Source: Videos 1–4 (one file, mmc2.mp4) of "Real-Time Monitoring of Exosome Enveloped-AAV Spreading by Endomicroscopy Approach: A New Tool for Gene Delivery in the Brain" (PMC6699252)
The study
The authors inject AAV vectors carrying GFP under the PGK promoter into the hippocampus of adult male C57BL/6J mice, and compare standard AAV (std) with exosome-enveloped AAV (exo), serotypes 6 and 9.

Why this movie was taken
Live mice were imaged by probe-based confocal laser endomicroscopy (488 nm). Green is GFP fluorescence. Left panel: ipsilateral hemisphere, vector-injected; right panel: contralateral, PBS-injected. By the supplement's list: Video 1 std-AAV6, Video 2 exo-AAV6, Video 3 std-AAV9, Video 4 exo-AAV9; title cards in the frames show which is playing. A flexible probe of 10,000 fibres is moved slowly (0.3–0.6 mm/s) through the brain, so the view changes as it travels. The field is a circle about 300 µm wide; resolution is 3.3 µm, so single cells look blurred. Acquisition 12 frames/s; each panel has its own clock. Scale bar 20 µm. Mice were imaged 1, 2 and 3 months after injection; which month is shown is not stated.

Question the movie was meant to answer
Where is GFP fluorescence detected in the two hemispheres, how strong is it, and does it differ between vectors?

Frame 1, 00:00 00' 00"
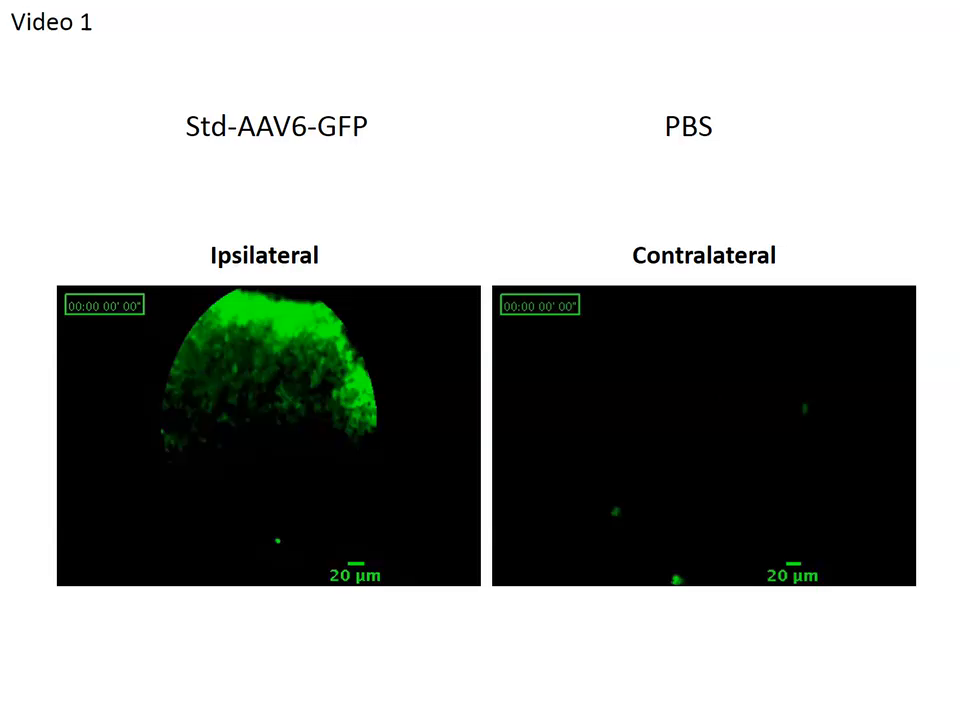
The system is the adult mouse hippocampus, where pyramidal and granule neurons lie in dense layers among glia and send axons locally and, for some, across the midline to the opposite hippocampus. An AAV capsid binds surface glycans, is endocytosed and delivers its genome to the nucleus, where it persists mostly as an episome. The PGK promoter is active in most cell types, so GFP reports successful delivery and expression rather than neuronal identity. An exosome envelope could change how the vector enters cells and spreads. The commissural axons make the PBS-injected side informative, because vector or GFP could reach it by axonal transport.

Here, with std-AAV6, the injected hemisphere already holds strong fluorescence: a saturated band grades into fainter, mottled tissue and then into darkness. This fits many GFP-filled cell bodies and processes packed together, probably near the vector deposit, though at 3.3 µm resolution they merge and cell types cannot be assigned. The dark part may be untransduced tissue or poor probe contact. The contralateral side shows only a few faint, isolated spots, which could be sparse GFP or autofluorescence. Expression was established weeks earlier, so upcoming changes should mainly reflect the probe's travel through tissue.

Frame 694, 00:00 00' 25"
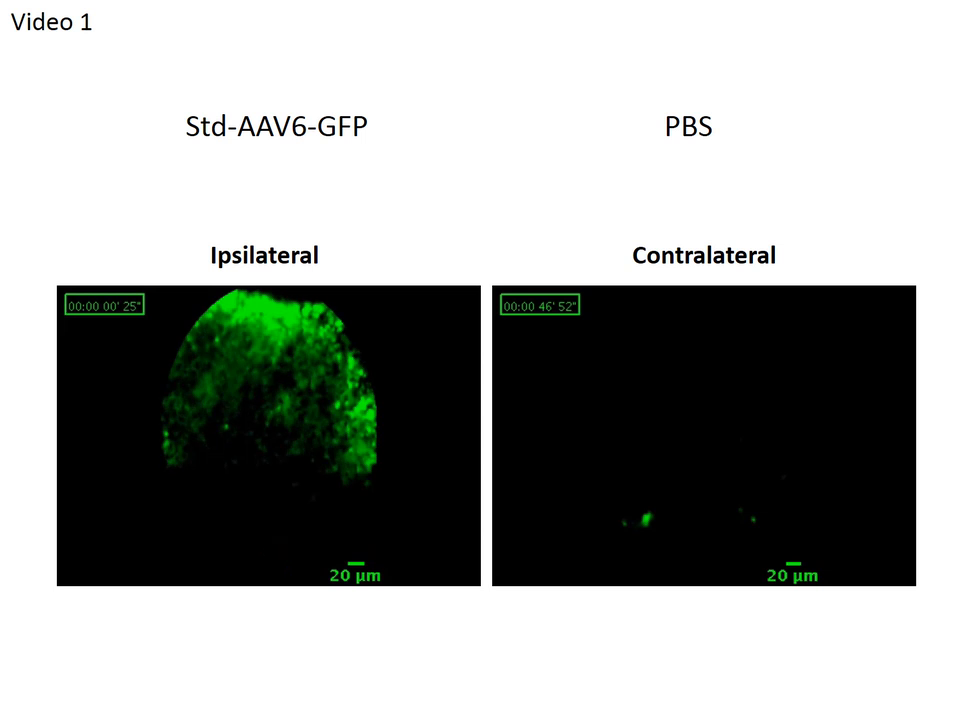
The two hemispheres differ sharply in how much tissue holds GFP. On the injected side the probe still faces the same std-AAV6-transduced territory 0.25 s later by its own clock (the panel was held on its first image until then). The saturated band, the mottled tissue and the edge of the dark region keep their places, so the probe has hardly moved against the brain, although the stated speed would allow roughly 75–150 µm. The band thins and resolves into small bright grains, probably GFP-filled somata and processes, most likely because depth, contact or probe pressure altered slightly; cells cannot lose GFP that fast. The lower field stays dark, from poor probe contact or untransduced tissue.

Over 46 s the PBS side yields only a few spots. They shift together, dim and recover, and the brightest, about 10 µm across, wanders only some 75 µm, so the probe sampled little more than one field there, contrary to my earlier expectation of steady travel. Spots that move as a group probably lie in the tissue, but they could be sparse GFP or autofluorescence.

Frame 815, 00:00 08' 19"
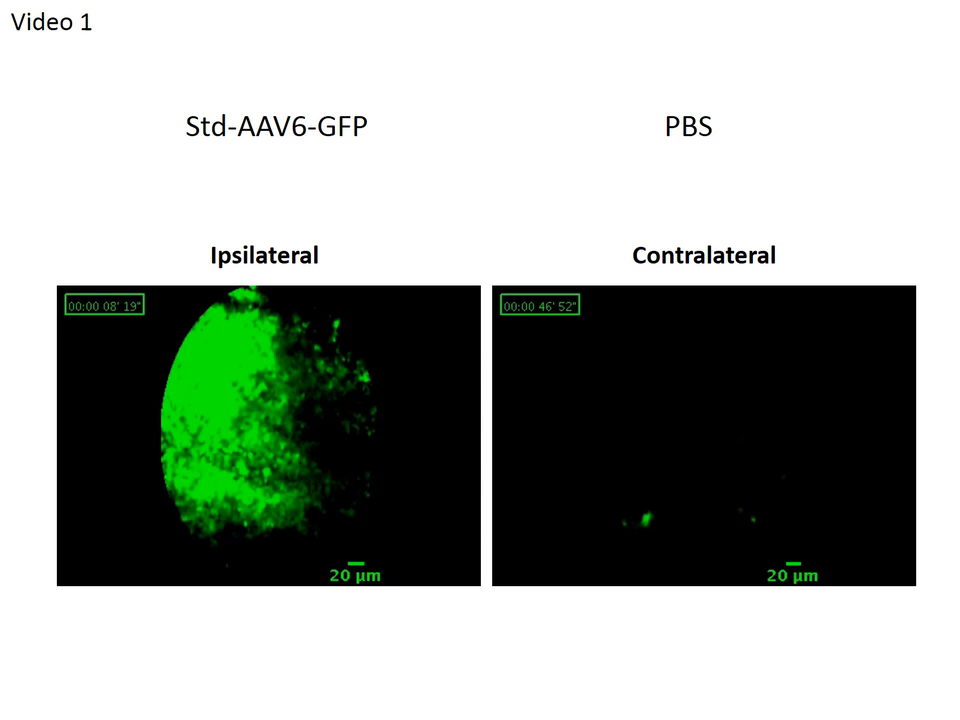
GFP-rich tissue on the injected side now gives way to an even denser territory beside nearly dark tissue. First the mottled signal thins. From about 2.7 s a bright rim appears along one side and widens into a sharp-edged crescent. By 6.9–7.6 s everything has drawn back to a saturated wedge with half the field black; then, within 0.6 s, dense signal again covers roughly half the circle, grading into grains where it is not saturated. GFP cannot build up or vanish this fast. A reversible loss with an abrupt return fits tissue lifting off part of the probe face and pressing back, and the territory itself is probably cells near the vector deposit or a packed neuronal layer. The curved edge could therefore mark contact as easily as a lamina border or the limit of vector spread.

The far side of the field briefly lights up, then darkens again, so its fibres work. A faint central patch keeps nearly the same place from 0.25 to 4.5 s, which again suggests a nearly halted probe, dragged tissue or adhering material.

The PBS panel is held at 46.52 s and adds no evidence.

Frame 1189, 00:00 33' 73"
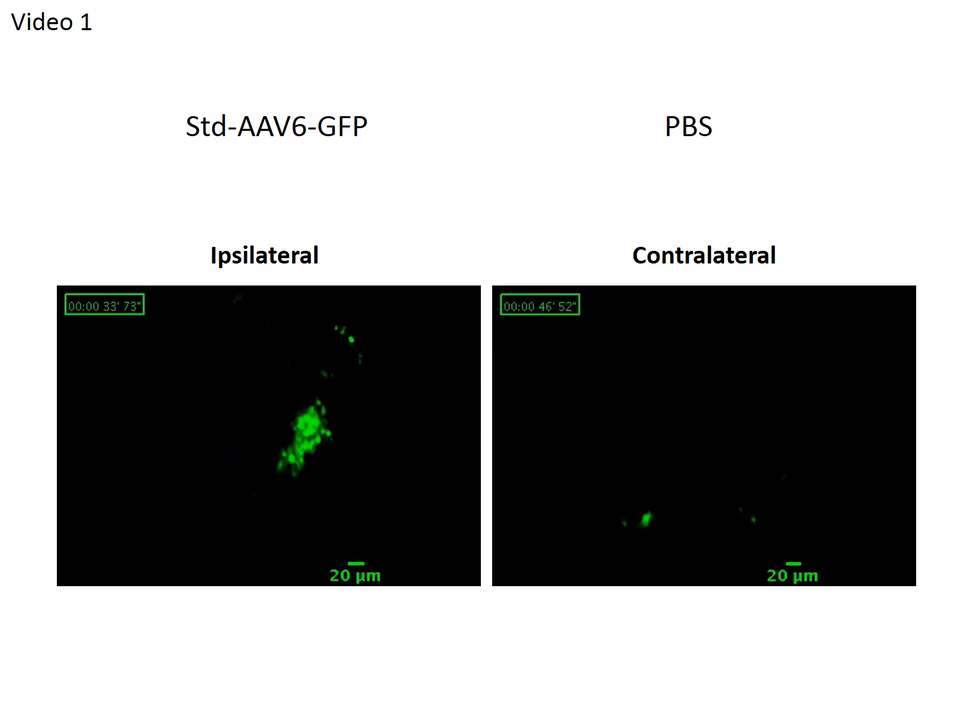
GFP-filled tissue now occupies almost the whole probe field, then nearly vanishes, so std-AAV6 transduced a dense territory about 300 µm or more across here. The bright area extends across the formerly dark side by 16.7 s and fills most of the circle by 20.9 s, but not steadily. Near 12.8, 15.8, 18.3 and 22 s part of the field goes dark up to a straight, oblique edge and refills within about a second. The cells cannot switch GFP so quickly, so tissue is probably losing and regaining contact with part of the probe face.

From about 24 to 33 s the lit territory shrinks gradually from its margins and a dark core opens, while grains, probably somata and processes no longer merged by saturation, remain distinct. Loosening contact or a small depth change fits this shrinking outline better than photobleaching, which should dim the whole field.

By 33.7 s only one cluster, roughly 80 µm long, and a few spots remain. That last loss takes under 0.6 s and fits lost contact or the probe leaving the territory. The cluster is too large for one soma, so it is probably several transduced cells, or GFP-rich tissue stuck to the probe.

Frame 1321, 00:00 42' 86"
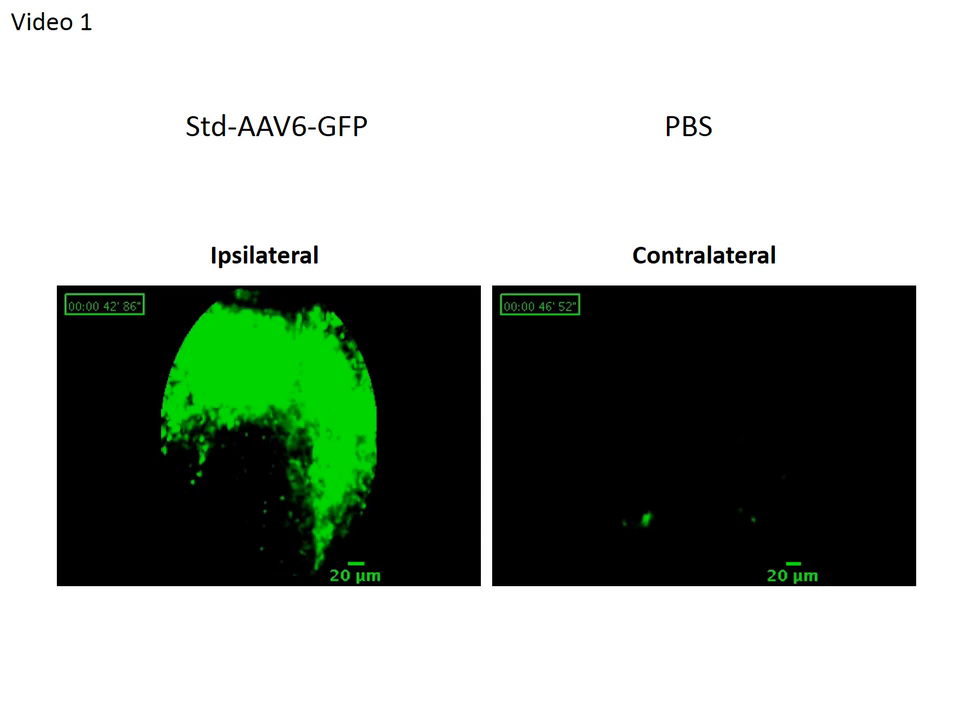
GFP-rich tissue disappears and then returns abruptly at saturating strength, so the probe most likely lost and regained contact with std-AAV6-transduced tissue. The cluster is gone by 34.9 s, leaving one faint spot, which makes lasting adhesion to the probe less likely. The field is still almost empty at 38.0 s, apart from signal at one edge. The gap could also be poorly transduced tissue or a fluid-filled space, and the uneven motion prevents converting its duration into distance.

By 38.6 s, only 0.6 s later, a dense crescent has entered, with a granular arm curving around a dark core. It changes little until 41.1 s, suggesting a pause, then broadens by 42.9 s as the arm saturates. The grains are probably GFP-filled somata and processes. The crescent's outer curve is simply the rim of the probe's field, so it says nothing about anatomy. Only its inner border could follow a neuronal layer, such as the dentate granule layer, and tissue touching one side of the probe would give the same shape. The PBS panel remains held.

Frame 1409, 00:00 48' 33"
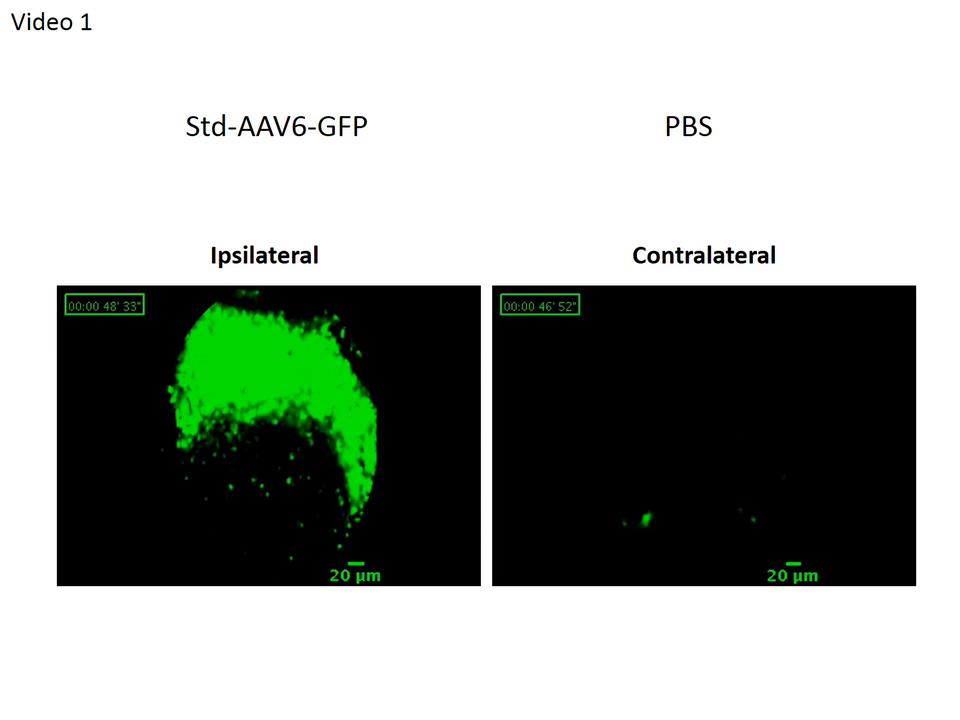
GFP-rich tissue stays under the probe throughout these 5.5 s but reshapes slowly, so the probe is probably nearly halted against one std-AAV6-transduced territory. The stated speed would carry it through several fields, yet the broad saturated band remains. Its granular arm moves outward by tens of micrometres, thins and shortens, while the opposite flank retreats only slightly late on. This unequal movement argues against simple sliding and fits tissue deformation, a small depth change or altered contact; the cells are not losing GFP this quickly.

The core within the curve gains discrete fluorescent spots, clear from about 45.9 s, so that region is not wholly unreadable to the probe. At roughly 5 µm, many spots seem small for whole neuronal somata and could be cut processes, parts of cells or debris. The bright-to-sparse boundary may follow a neuronal layer, but its changing shape weakens any anatomical reading. The PBS panel remains held.

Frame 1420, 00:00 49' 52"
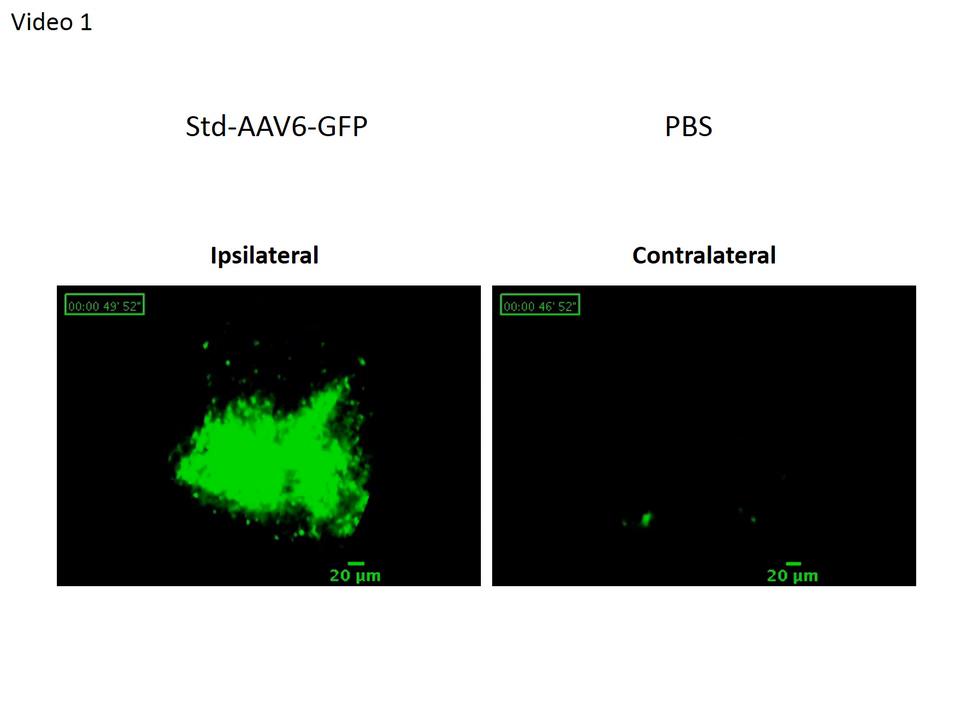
The probe now appears to move again relative to the std-AAV6-transduced tissue, showing that this GFP-rich territory is narrow here, with sparse signal on both sides. In 1.2 s the dense band shifts about 100 µm across the field into the formerly dark core, slowly at first and then faster, and its trailing edge comes into view. The cells that filled the field's edge are replaced by near-darkness with a few spots. The core's earlier spots are largely gone by 48.9 s, which argues against debris fixed to the probe.

The band is roughly 100–130 µm thick, though saturation probably inflates this. That fits a packed neuronal layer of transduced somata, such as the granule layer, but a vector-spread track or a fold of tissue is also possible. Its change from a curved arm to a compact wedge means the tissue is probably also deforming or tilting, so the outline is not reliable anatomy. The PBS panel remains held.

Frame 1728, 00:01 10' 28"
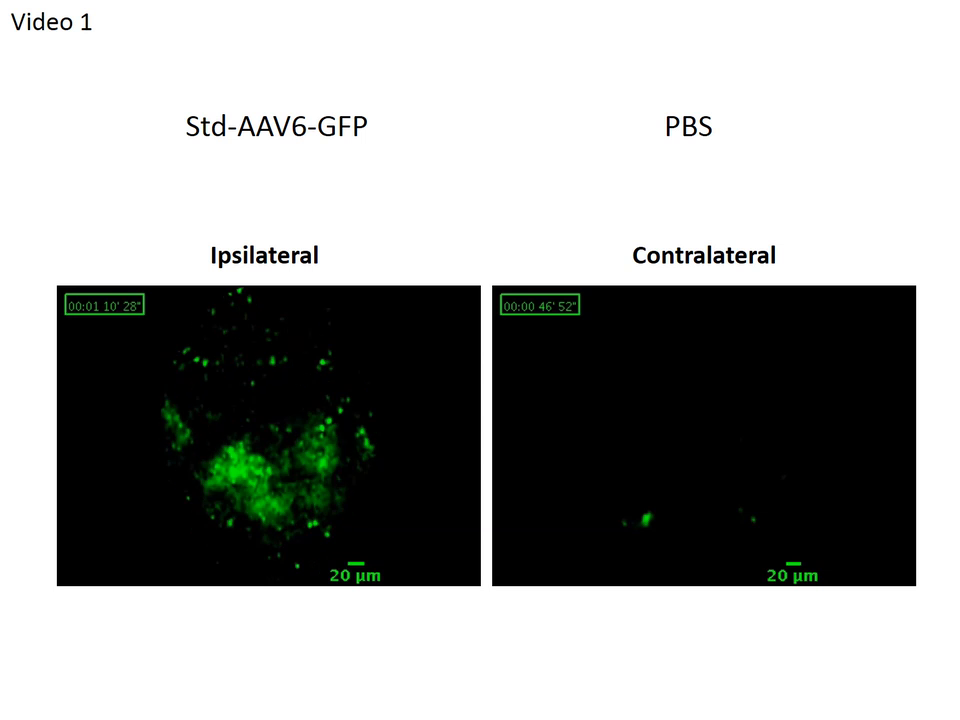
The dense std-AAV6 territory slides back the way it came and leaves the field, and after a gap the probe meets tissue where GFP is weaker and more scattered. The band stays put until 50.8 s, then retreats by at least 45 µm until only a cluster at the field's edge remains at 52.6 s. This reversal fits a probe backing up or deformed tissue recoiling. At 56.3 s even isolated spots are gone. The gap could be untransduced tissue, a fluid-filled space or lost contact; its complete darkness argues against fluorescent material staying fixed to the probe.

At about 60.5 s signal returns along one edge of the probe, is lost at 62.3 s, and by 62.9 s is back as a mottled, unsaturated band with many discrete spots. At 66.6 s the spots lie across much of the field over a faint haze, and by 70.3 s patchy signal about 200 µm long has entered. The haze is probably fine GFP-filled dendrites and axons below the resolution limit. The spots, roughly 5–10 µm, could be small or partly sampled somata, or cut processes. This fits sparser transduction with fewer genomes per cell, but weaker probe contact would also dim the signal. The PBS panel remains held.

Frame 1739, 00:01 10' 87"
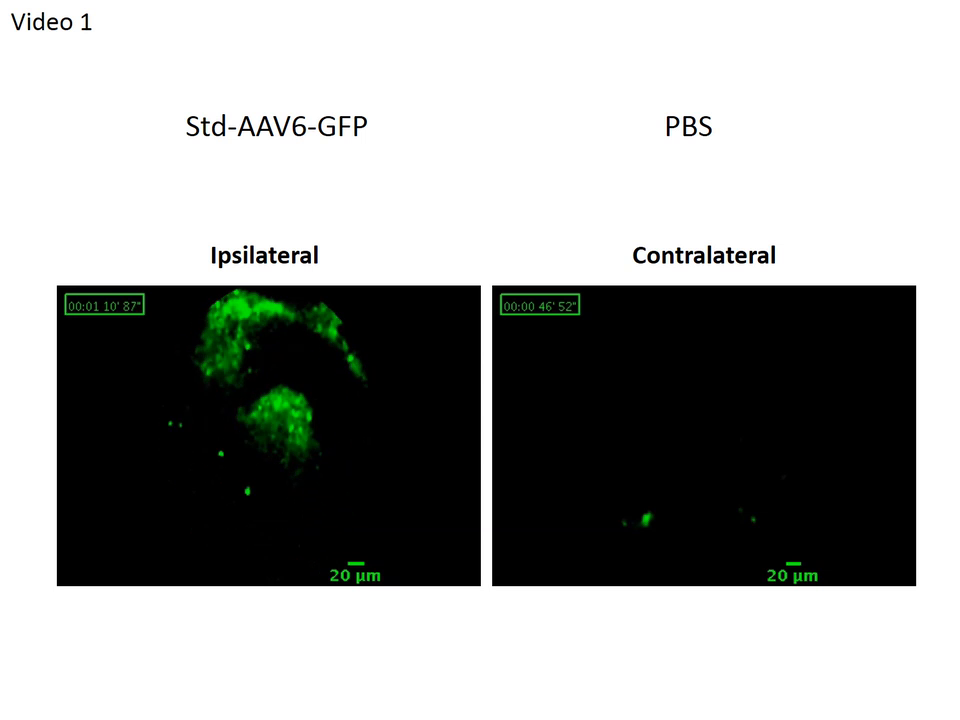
Within 0.59 s, scattered GFP signal gives way to two compact std-AAV6-transduced regions separated by near-darkness. At the stated speed the probe could travel about 180–350 µm, enough to replace most of its field, but it has often lingered, and a sudden change in contact would do the same. The earlier patches cannot be matched confidently to the new ones. Most of the discrete spots also vanish, leaving only a few, which argues against debris fixed to the probe.

One region is an arc over 200 µm long, near saturation at its crest and thinning along one flank; the other is a granular patch roughly 100 µm across within its curve. The grains are probably somata and processes. The arc's outer edge follows the rim of the probe field, where signal also first returned before, so it most likely marks tissue touching one side of the probe face. A curved layer around a separate cell group, such as the dentate granule layer around the hilus, cannot be read from it.

This renewed strong signal weakens my suggestion that the probe was simply moving away from the vector deposit. The PBS panel remains held.

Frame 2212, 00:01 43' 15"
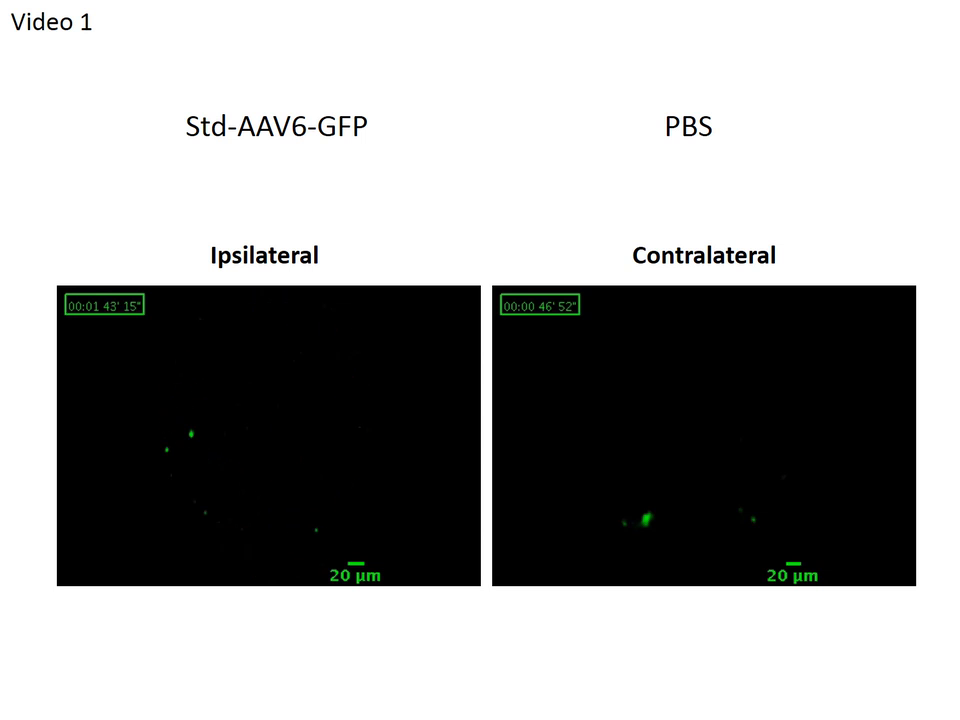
The probe repeatedly loses and regains std-AAV6-transduced tissue, at least five times in 32 s, ending where the injected hemisphere shows almost no GFP. The compact regions give way to an oblique band and then to scattered spots by 1 min 18 s. Weaker, granular patches, probably loosely packed GFP-filled somata and processes, occupy the field at 1 min 22 s. Only isolated spots or nothing remain from 1 min 24 s to 1 min 30 s. Signal then returns at 1 min 31.5 s, 1 min 33 s, 1 min 36 s and 1 min 40 s, largely lost in between, and is gone by 1 min 43 s.

The same arrangement keeps coming back: an arc along one edge of the probe field and granular clusters inside it, which swing by about 50 µm from one view to the next. So the probe is probably rocking against one transduced area and losing contact, rather than crossing a series of separate ones. At the stated speed, 32 s would cover 10–19 mm, more than the depth of a mouse brain. The remaining roughly 5 µm spots resemble the smaller ones in the held PBS panel, so alone they cannot establish GFP on either side.

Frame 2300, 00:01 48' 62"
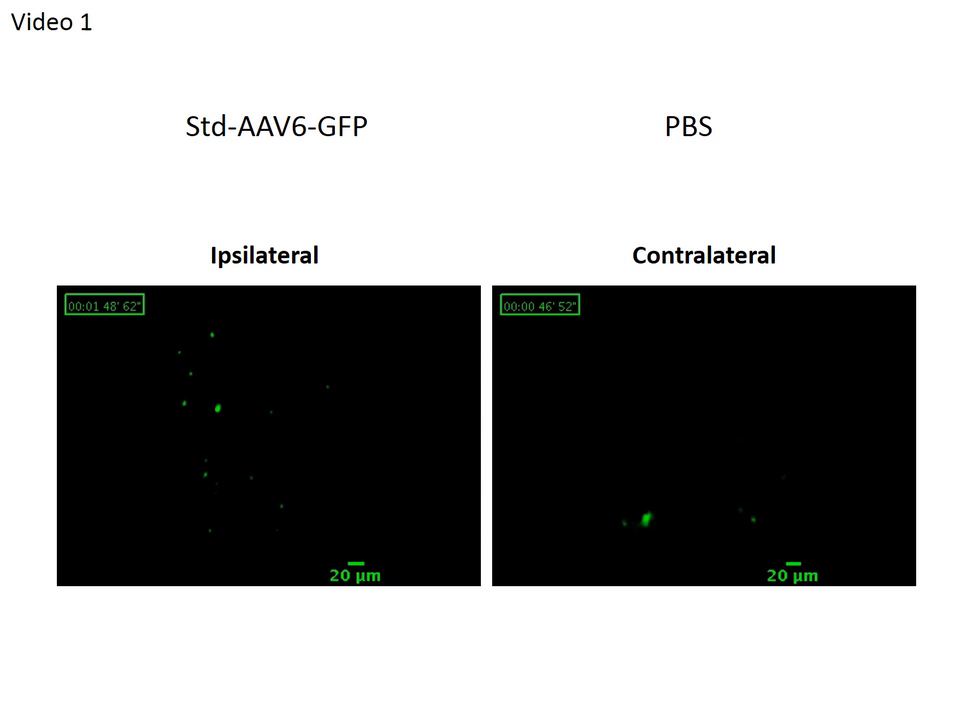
The injected hemisphere stays almost without detectable GFP, and the probe now samples little new tissue. The few spots at 1 min 43 s dwindle until the field is completely empty from about 1 min 45 s to 1 min 46 s; then about a dozen appear by 46.7 s. Many of these lie within about 2–6 µm of the same places at 48.6 s, although some dim or are displaced in between. The stated speed would have carried the probe 0.6–1.1 mm over those 1.9 s, so it was probably nearly halted. Breathing or heartbeat could rock the living brain and shift its contact with the probe. The empty interval argues against material long fixed to the probe face, but something newly caught there could still hold such positions.

Most are roughly 4–5 µm, barely above the resolution limit, with the brightest about 10 µm long, and none sits in a haze of filled processes. Small transduced cells, cut processes, autofluorescent granules such as lipofuscin, or debris remain possible, so their greater number does not show more std-AAV6 transduction. The PBS panel remains held.

